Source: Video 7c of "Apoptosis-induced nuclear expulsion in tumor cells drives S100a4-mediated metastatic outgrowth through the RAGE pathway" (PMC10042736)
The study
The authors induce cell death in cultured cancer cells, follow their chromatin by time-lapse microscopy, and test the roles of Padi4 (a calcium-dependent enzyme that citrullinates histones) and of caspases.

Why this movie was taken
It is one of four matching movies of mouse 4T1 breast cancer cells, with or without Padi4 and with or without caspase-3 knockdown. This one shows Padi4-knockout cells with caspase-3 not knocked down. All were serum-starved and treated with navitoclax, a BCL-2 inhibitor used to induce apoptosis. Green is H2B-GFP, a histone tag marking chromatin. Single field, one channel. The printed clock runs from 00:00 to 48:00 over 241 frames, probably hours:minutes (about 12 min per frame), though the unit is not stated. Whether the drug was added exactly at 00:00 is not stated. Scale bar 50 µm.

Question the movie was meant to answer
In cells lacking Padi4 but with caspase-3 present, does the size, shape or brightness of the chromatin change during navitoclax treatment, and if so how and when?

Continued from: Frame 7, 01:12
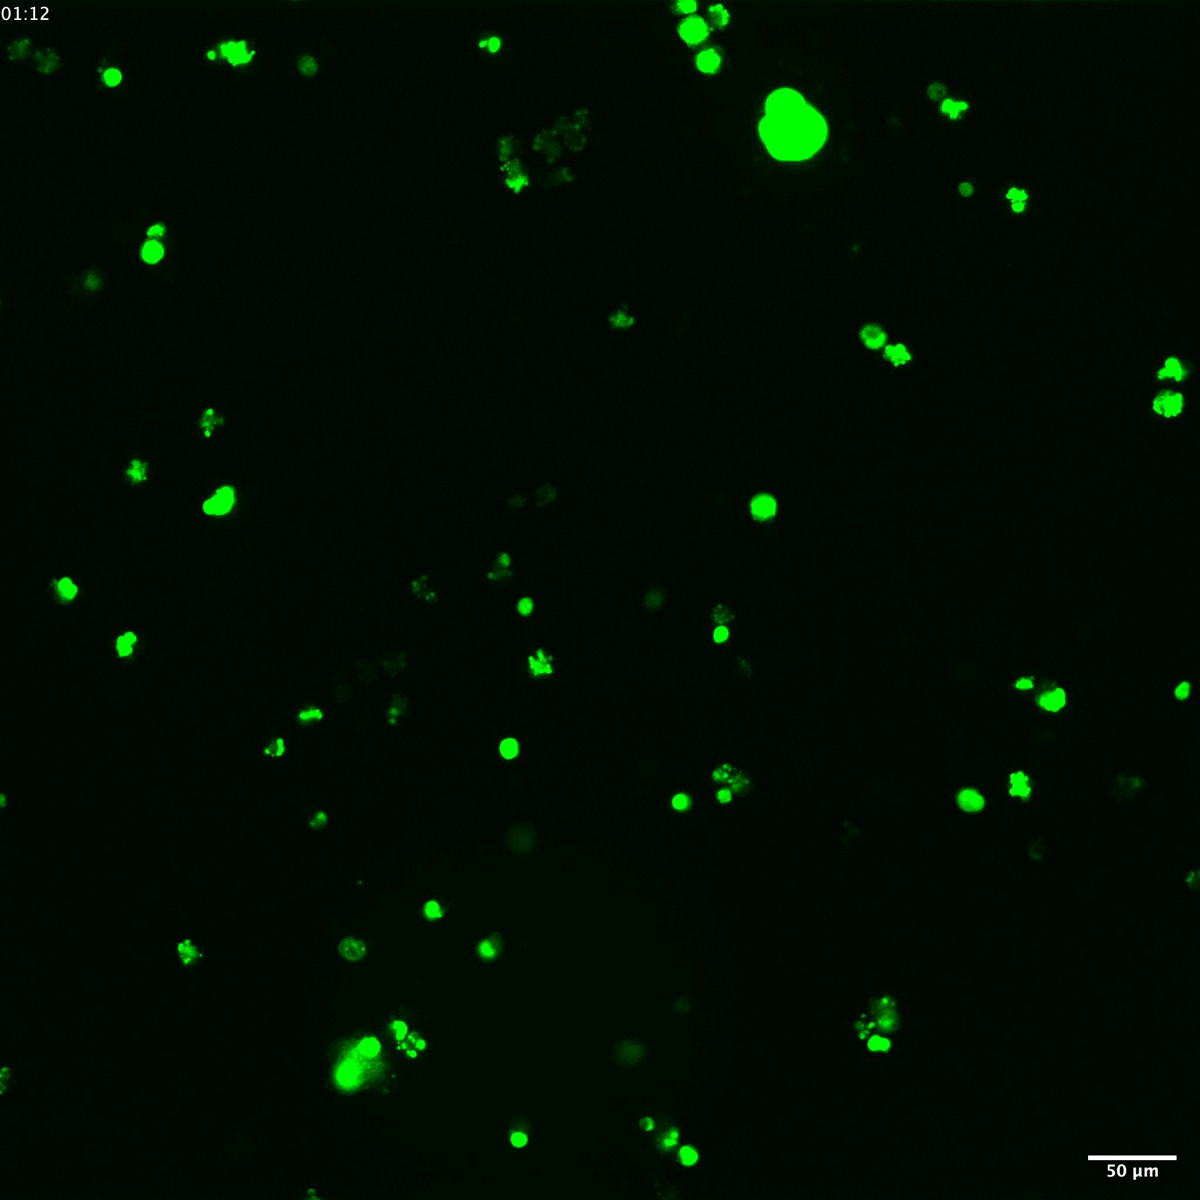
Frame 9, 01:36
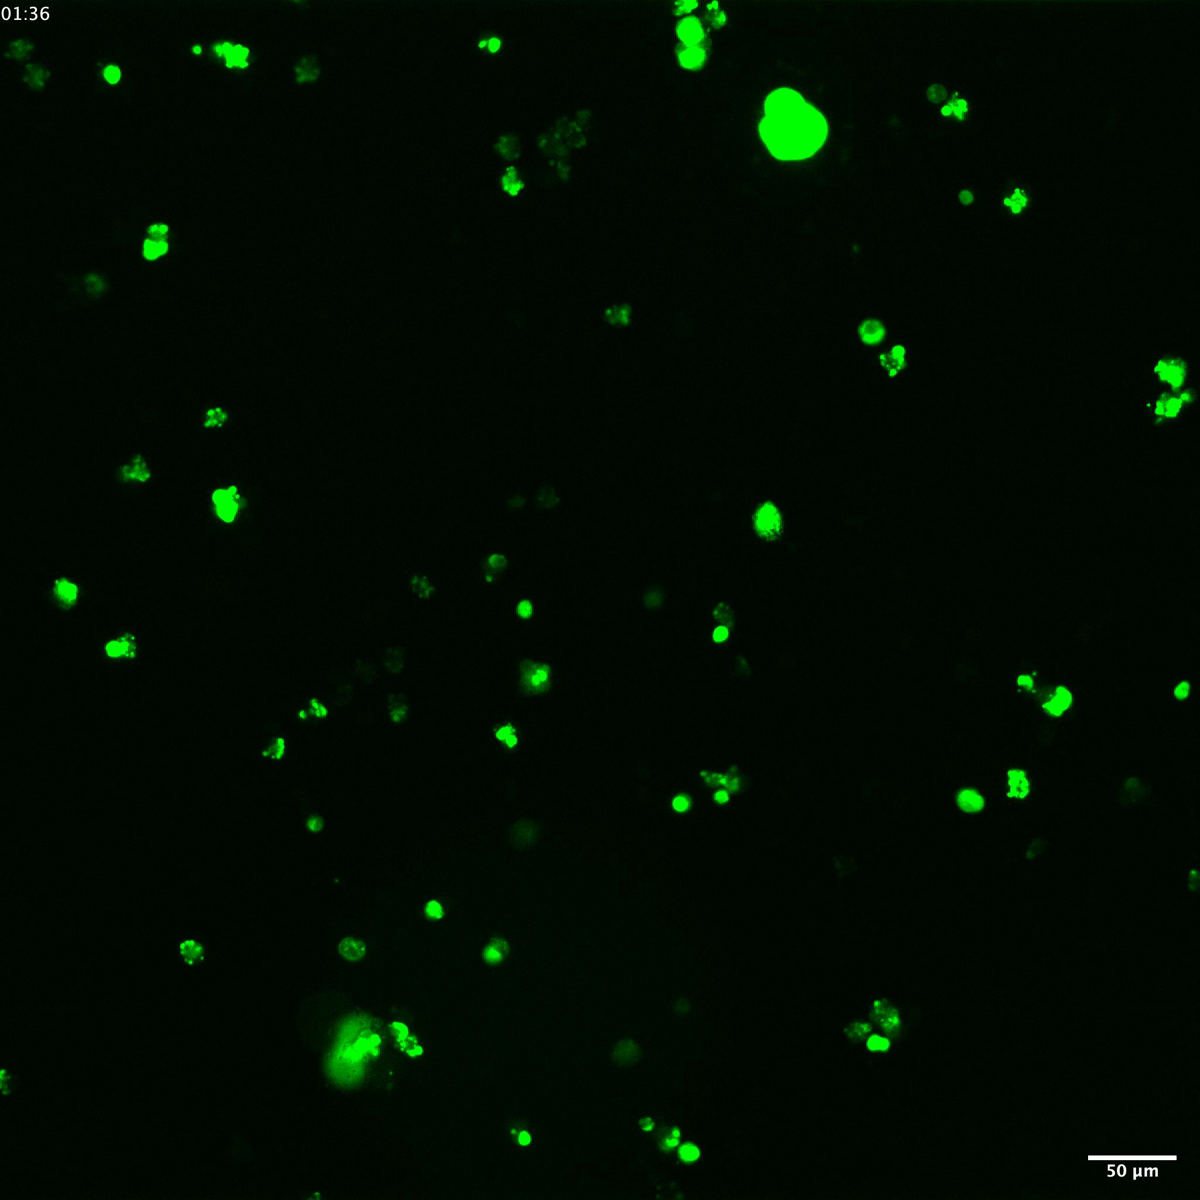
More cells are breaking up their nuclei, and one large cell is now the strongest candidate for chromatin dispersal without Padi4. In the large lower-left cell, the dense cores seen at 01:12 give way by 01:24 to a broad, softer cloud, roughly 30 by 40 µm by 01:36, with a few compact bright pieces on one side. Nuclear rupture could release decondensing chromatin or free H2B-GFP. Defocus is also possible, although the neighbouring fragments stay sharp.

Elsewhere, the round nucleus right of centre elongates, then becomes oval and grainy with a ragged edge. A smooth nucleus below the central bead cluster notches, then splits into lobes, and the knobbly one on the left sheds beads. These stepwise changes fit caspase-3 activity. A ring-shaped nucleus at the upper right, already hollow and scalloped at 00:36, stays whole, so a rim stage can last about an hour or need not lead promptly to breakup. The central cluster is again hazy around bright pieces, which leaves spreading there unresolved.

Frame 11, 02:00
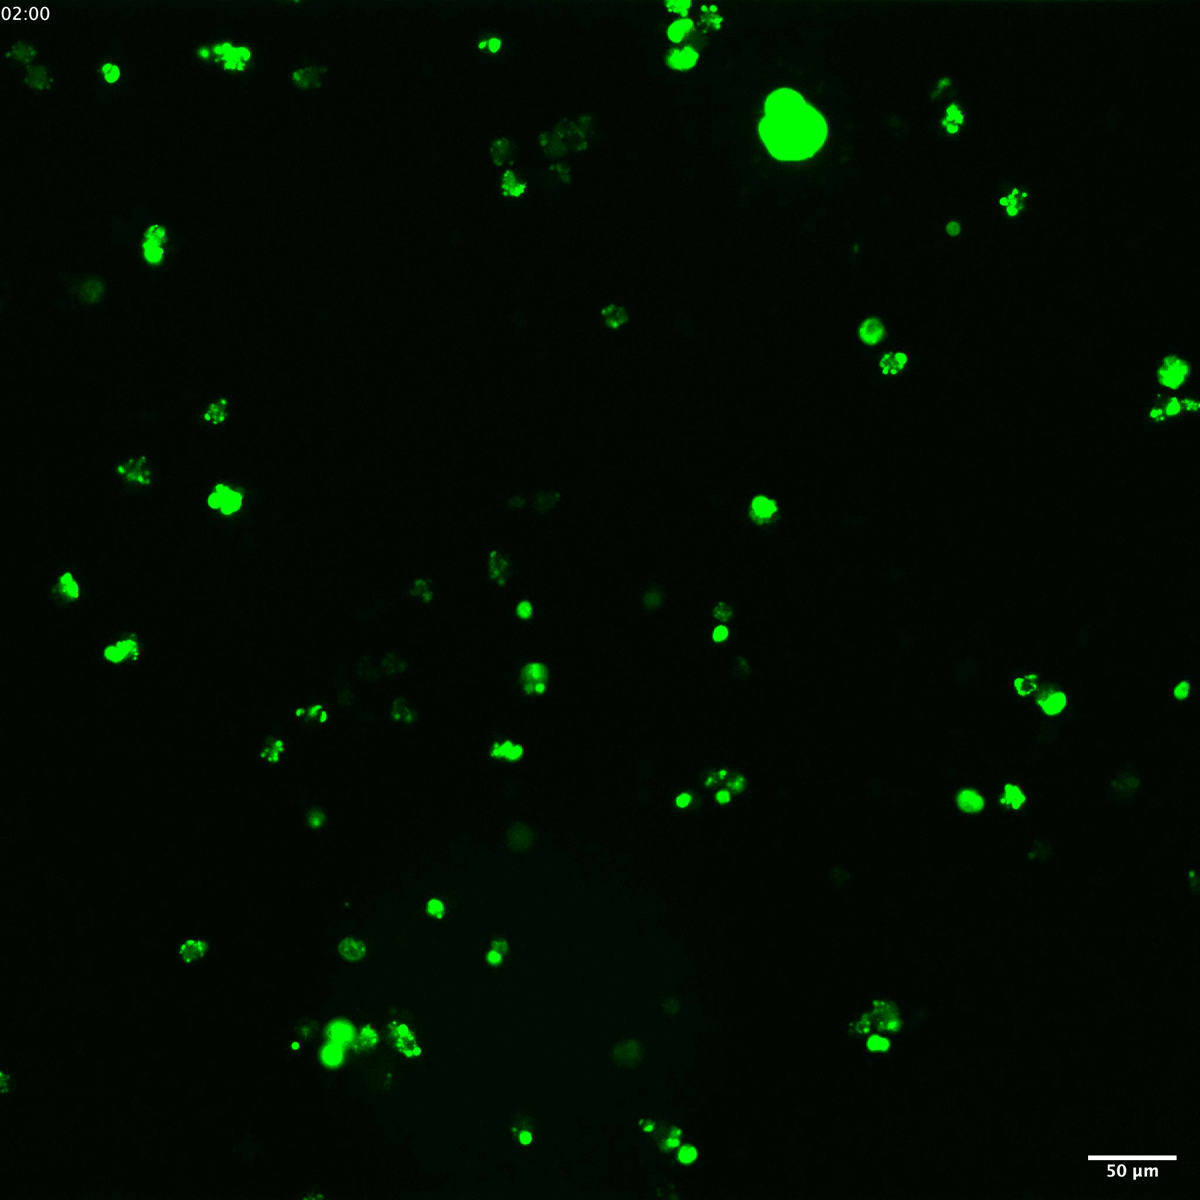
The large lower-left cell has lost its cloud, so it no longer shows sustained chromatin expansion without Padi4. The broad haze persists at 01:48 beside a dim rounded bulge that shifts along its edge. By 02:00 both are gone, leaving two smooth, bright bodies about 15 µm wide, a speckled cluster and a few small pieces. The bulge looks like a bleb, so the haze may have been H2B-GFP loose in the cytoplasm, later lost or split among fragments, while the remaining chromatin packed tightly. Refocusing of a rotating cell could also sharpen it.

Elsewhere, apoptotic breakup continues. The grainy nucleus right of centre becomes two-lobed, then a compact body with a dim ragged fringe, again condensing rather than swelling. A dim capped nucleus near the centre separates into beads, and the cell below the hazy central cluster stretches into a row of lobes. That cluster now shows separate bright pieces within a rounded haze, with no outward spread. The ring-shaped nucleus at the upper right is still whole, so its rim stage has lasted nearly an hour and a half.

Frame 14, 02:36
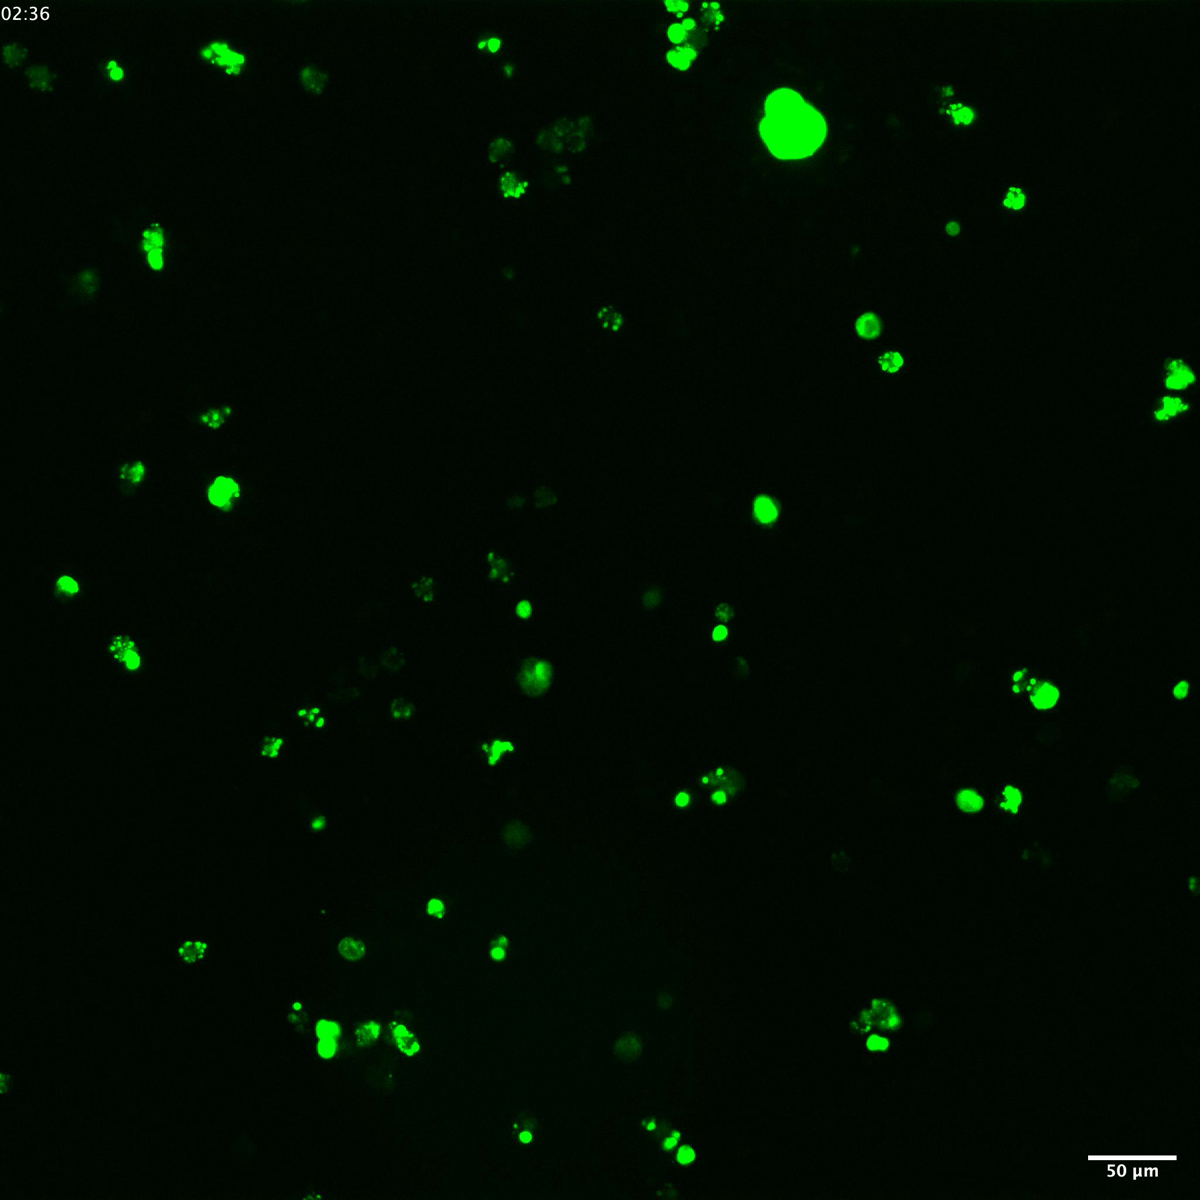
Most dying cells have passed the violent phase of nuclear breakup and are mainly rearranging condensed pieces, though one is now expanding its chromatin. In the hazy central cell, the bright pieces seen at 02:00 soften by 02:12 into an uneven cloud about 23 µm wide, rounder by 02:36, where the nucleus was about 14 µm wide at 00:12. Its total signal barely changes while its peak at 02:12 drops below saturation, so the same H2B-GFP is spreading over more area. Chromatin may be loosening here without Padi4, perhaps as water and ions enter a failing cell. Because neighbours stay sharp, only local defocus or rotation could mimic this, and one cell has already given such a false start.

The large lower-left cell goes the other way: its two bodies stay bright and become slightly smaller and sharper, with no returning haze. Right of centre, the fringed body becomes a smooth oval, while the lobed nucleus on the left gathers into a rounder mass. A grainy nucleus at the right edge becomes lobed, so new breakup continues. The ring-shaped nucleus at the upper right remains whole after about two hours, making its rim a doubtful sign of imminent fragmentation.

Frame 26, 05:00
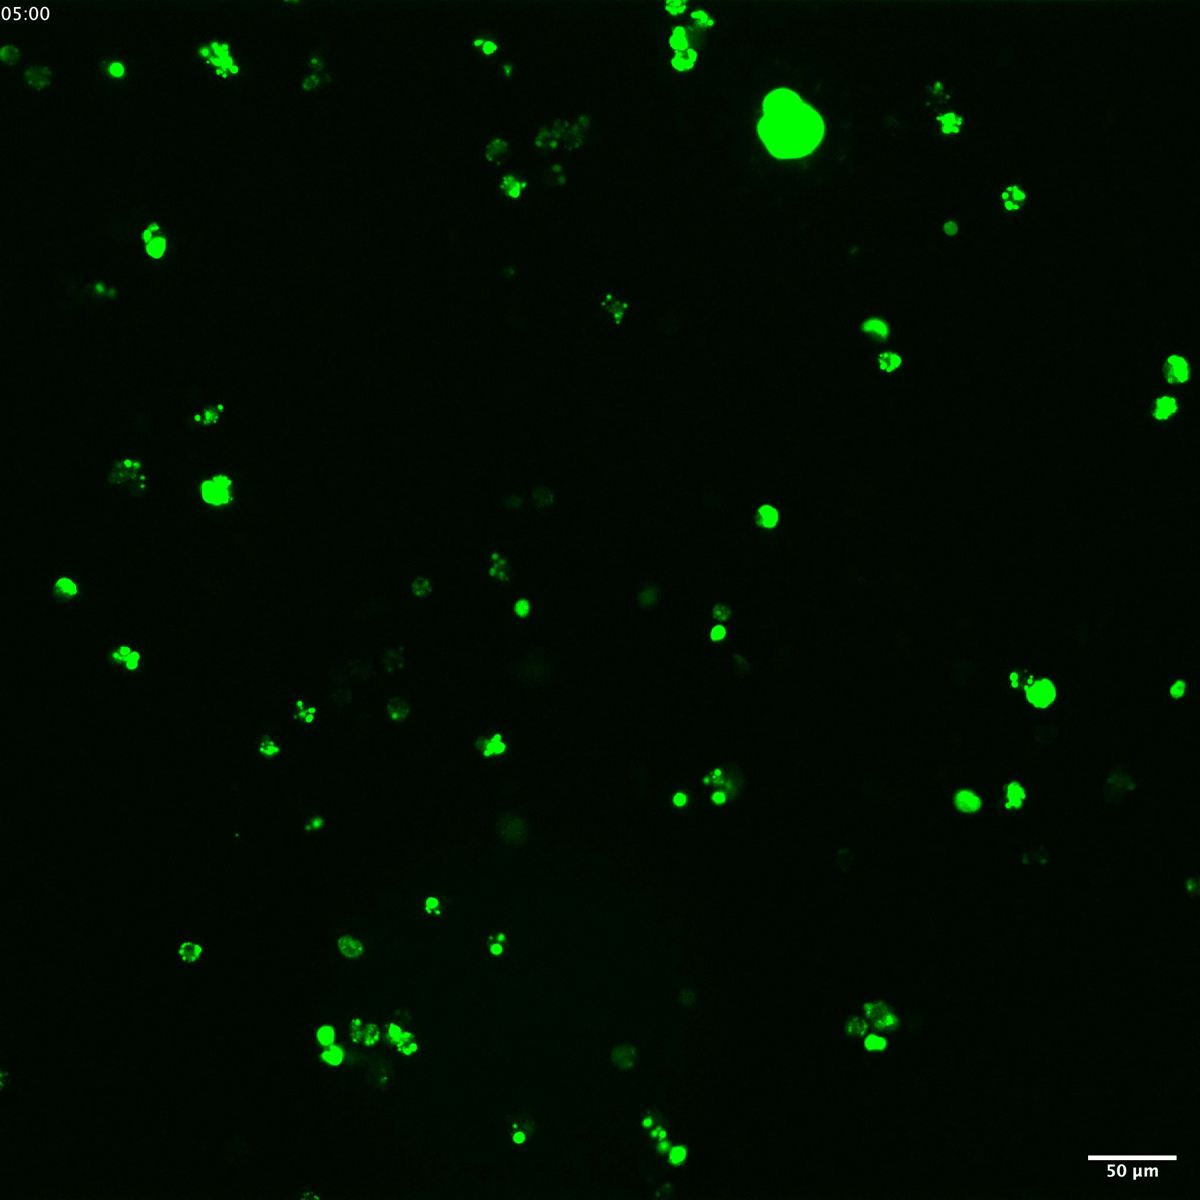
Most dead cells now hold condensed chromatin in a slow endgame, and the best expansion candidate bursts after a real, if brief, swelling. The hazy central cell rounds up and widens steadily, from about 23 µm at 02:36 to 26 µm at 03:36, with no loss of total signal. It then loses three quarters of that signal within 12 minutes, by 03:48, and is a bare trace by 05:00. A sudden loss after steady widening fits rupture of a swollen cell that releases H2B-GFP or cleaved chromatin better than slow drift out of focus, although detachment is not excluded. So one nucleus can expand without Padi4, but the expanded state does not last.

The upper-right ring-shaped nucleus has collapsed its chromatin to one side, first as a hazy cap, then as a sharp crescent by 05:00. Its changing angle suggests a turning cell. I was too quick to doubt the rim's link to apoptosis: chromatin crescents against the envelope are classic in other cells, although this nucleus still has not fragmented.

Elsewhere, the oval nucleus right of centre becomes smaller and notched, and a grainy one beside the lower-left pair separates into beads. On the left, one speckled cluster gathers into fewer smooth lobes while another loosens into scattered beads, so fragments keep rearranging without general swelling.

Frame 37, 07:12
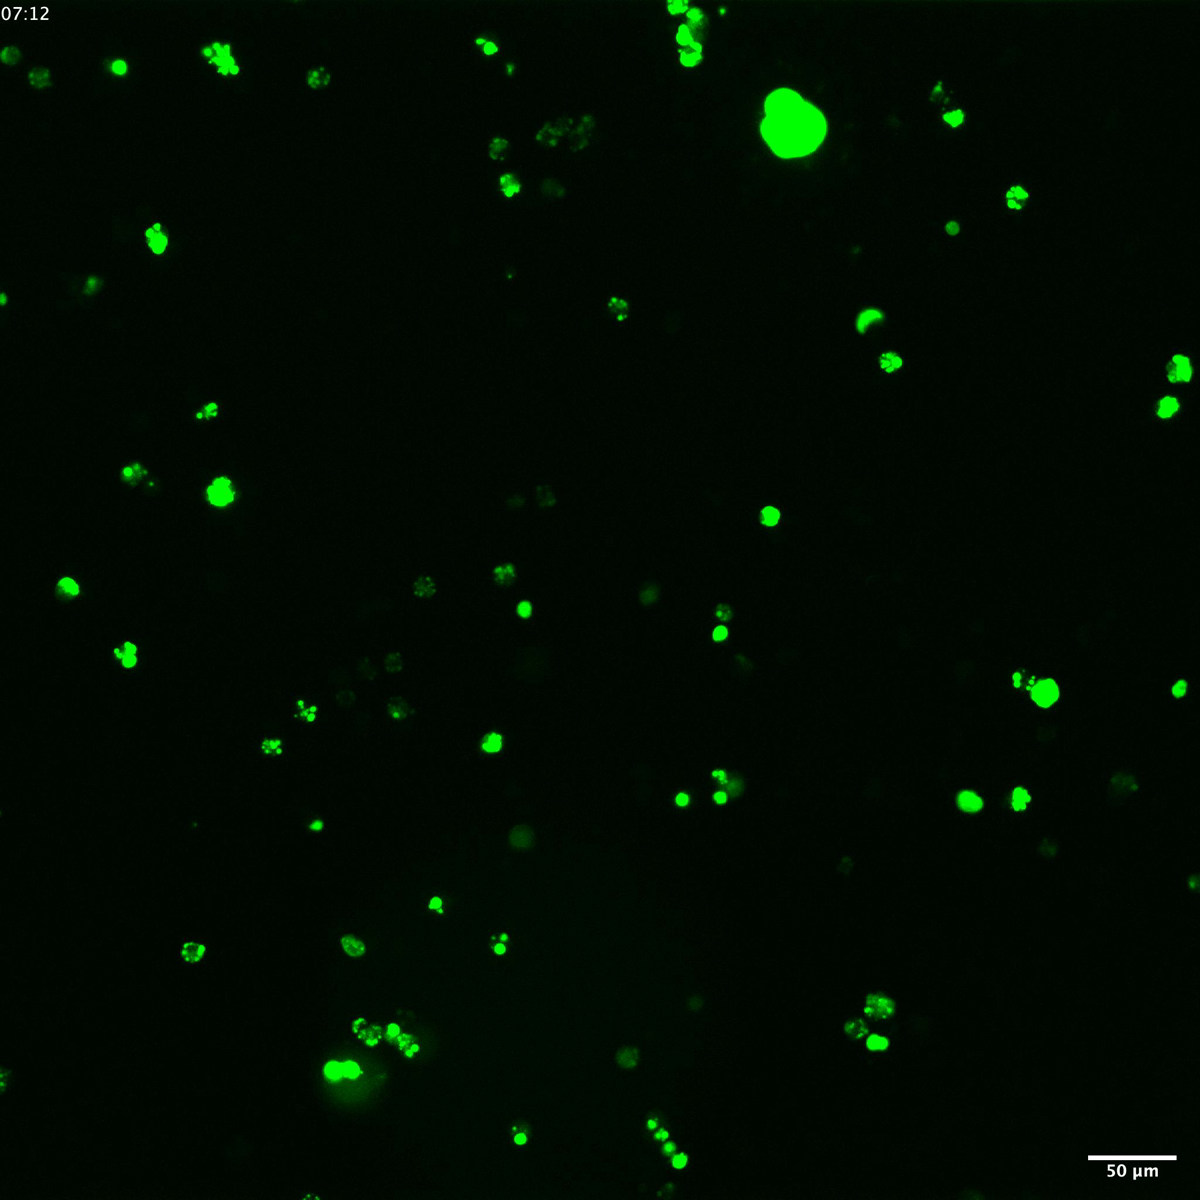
Dead cells are mostly gathering scattered chromatin pieces into rounder packages, while the lower-left pair of condensed bodies has acquired a new halo. That pair turns and comes into contact by 06:24, when a faint, smooth haze appears beside it within one 12-minute step, then brightens and reaches about 35 µm across by 07:12. The bodies stay bright and keep their size, so this is not their whole chromatin swelling. The sudden start suggests a leak of H2B-GFP or cleaved chromatin into a ballooning cell, as in secondary necrosis; in dying HeLa cells, abrupt membrane swelling with release of DNA also follows an apoptotic phase of shrinkage (PMC4649531). Out-of-focus light could contribute. No signal lay at that spot between 05:00 and 06:12, so this is probably a new release and not the early haze persisting.

Elsewhere, scattered beads on the left collect around one larger body, a lobed nucleus below the centre becomes compact, and a clustered one at the upper right loses its separate beads. Relaxation after blebbing probably lets the fragments regroup. The upper-right crescent becomes smoother and more concave without fragmenting. No population-wide expansion has occurred without Padi4.

